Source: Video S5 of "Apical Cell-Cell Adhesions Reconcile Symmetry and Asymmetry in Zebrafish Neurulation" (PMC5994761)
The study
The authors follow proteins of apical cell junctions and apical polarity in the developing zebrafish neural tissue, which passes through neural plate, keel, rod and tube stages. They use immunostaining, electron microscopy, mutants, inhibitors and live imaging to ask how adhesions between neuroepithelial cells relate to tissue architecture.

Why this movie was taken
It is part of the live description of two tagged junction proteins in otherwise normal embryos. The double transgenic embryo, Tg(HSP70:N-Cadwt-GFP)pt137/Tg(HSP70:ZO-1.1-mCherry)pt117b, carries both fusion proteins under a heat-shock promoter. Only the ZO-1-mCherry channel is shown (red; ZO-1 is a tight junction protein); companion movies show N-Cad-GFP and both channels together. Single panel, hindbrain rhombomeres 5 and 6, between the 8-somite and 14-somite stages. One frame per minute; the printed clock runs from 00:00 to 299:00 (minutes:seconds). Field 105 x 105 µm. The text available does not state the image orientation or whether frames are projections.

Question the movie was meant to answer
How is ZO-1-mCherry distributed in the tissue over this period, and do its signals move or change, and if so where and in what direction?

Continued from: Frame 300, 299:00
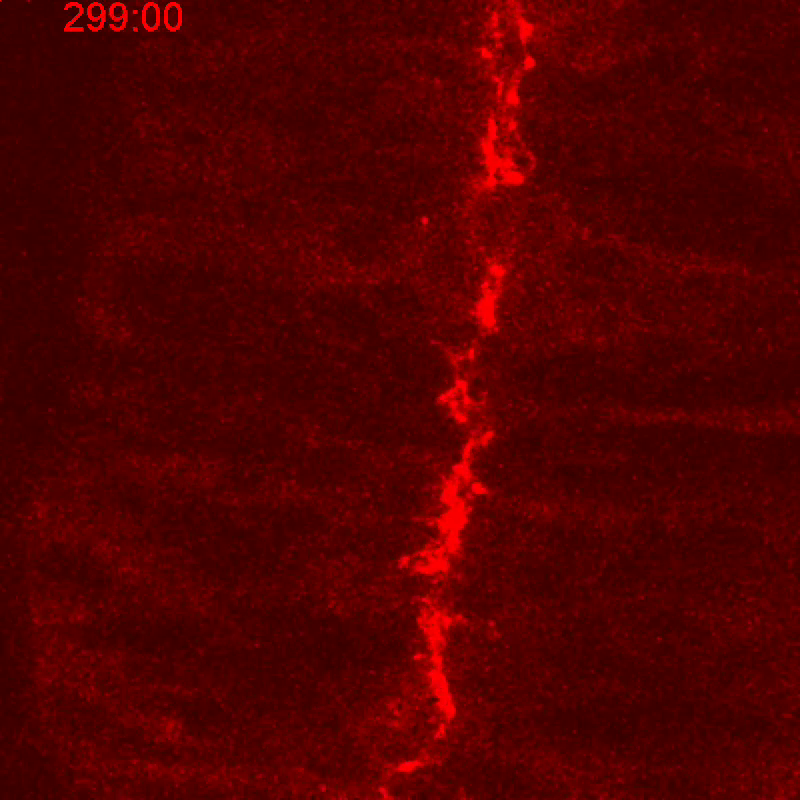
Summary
The hindbrain neuroepithelium gathers scattered ZO-1 assemblies into an apical midline. ZO-1 is a scaffold linking junctional membrane proteins to actin, so its clusters probably mark immature adhesions that become an apical junctional belt. At 00:00 they are faint, dispersed puncta and streaks. From 15:00 to 46:00 they form, merge and disassemble. Between about 46:00 and 152:00, foci and streaks on lateral contacts shift 3–5 µm toward a central band from both flanks, leaving a discontinuous file by 152:00. From 167:00 to 241:00 patches coalesce end to end and lateral tails shorten, giving a nearly continuous stretch of 35–38 µm at 241:00. The companion N-Cad movie of the same embryo, which outlines the cells, adds a second process: cells round up and divide at the band, and ZO-1 appears along the boundary between daughters within one to three minutes. Actomyosin pulling or contact shrinkage may drive the inward shifts, but neither is visible here. The file then bends, breaks and rejoins locally around rounded cells, while its upper end opens into paired strands. At 299:00 it is almost straight but still segmented, with no resolved lumen.

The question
The movie answers this partly: clearly for distribution, less so for mechanism. ZO-1-mCherry changes from scattered foci (00:00) through lateral streaks and clusters (60:00) and an aligned, broken file (152:00) to a mostly continuous midline (241:00, 299:00). The share of punctate signal within 5 µm of the band rises from about a quarter at the start to two-thirds or more by 262:00, later in the lower tissue than above. Individual signals move inward from both sides, best seen at 46:00–60:00, 118:00–132:00 and 145:00–160:00. Shared drift runs mainly along the midline, about 0.3 µm/min at first and almost nil after 187:00, so it cannot explain these opposed shifts. Signals also fuse, appear at division interfaces, fade and occasionally move outward. Transport is therefore supported but is not the sole source, and some sideways shifts follow cells rounding or dividing. Focal changes, moving cell ends and heat-shock expression remain confounders.

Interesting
1. Divisions at the band place ZO-1 on the midline suddenly. At five of them (98:00–99:00, 151:00–153:00, 168:00–170:00, 196:00–197:00, 203:00–204:00) ZO-1 between the daughters rises two- to fivefold in one to three minutes, together with N-Cad, whereas foci move inward at only about 0.2–0.7 µm/min. Confidence is high for the timing, low for the source: in other embryos N-cadherin concentrates in the furrow and neighbours enter it (PMC7774892), so ZO-1 may be recruited anew or brought by neighbours. Photoconvertible ZO-1, and blocking division, would test it.

2. Rounded cells 10–14 µm across bend or interrupt the file, and several are seen to divide in the N-Cad movie (for example the cell rounded at 162:00–166:00, which divides at 168:00–170:00). ZO-1 stays on their midline-facing borders, and junctions swing with the cells' shape rather than being lost. Some daughters end up on opposite sides, others on one flank (227:00–229:00, 279:00–281:00). Confidence is high for mitosis in those cases, moderate for division as the cause of bends and breaks. Labelled chromosomes and blocked division would test it.

3. The upper file opens into loops and paired strands 4–5 µm apart (262:00–299:00), while the lower file stays mainly solid. This may be left and right apical rings becoming distinct before lumen opening, as described in the nascent spinal cord (PMC7774892). Confidence is moderate for pairing, low for lumen preparation. Longer 3D imaging with apical and lumen markers would test it.

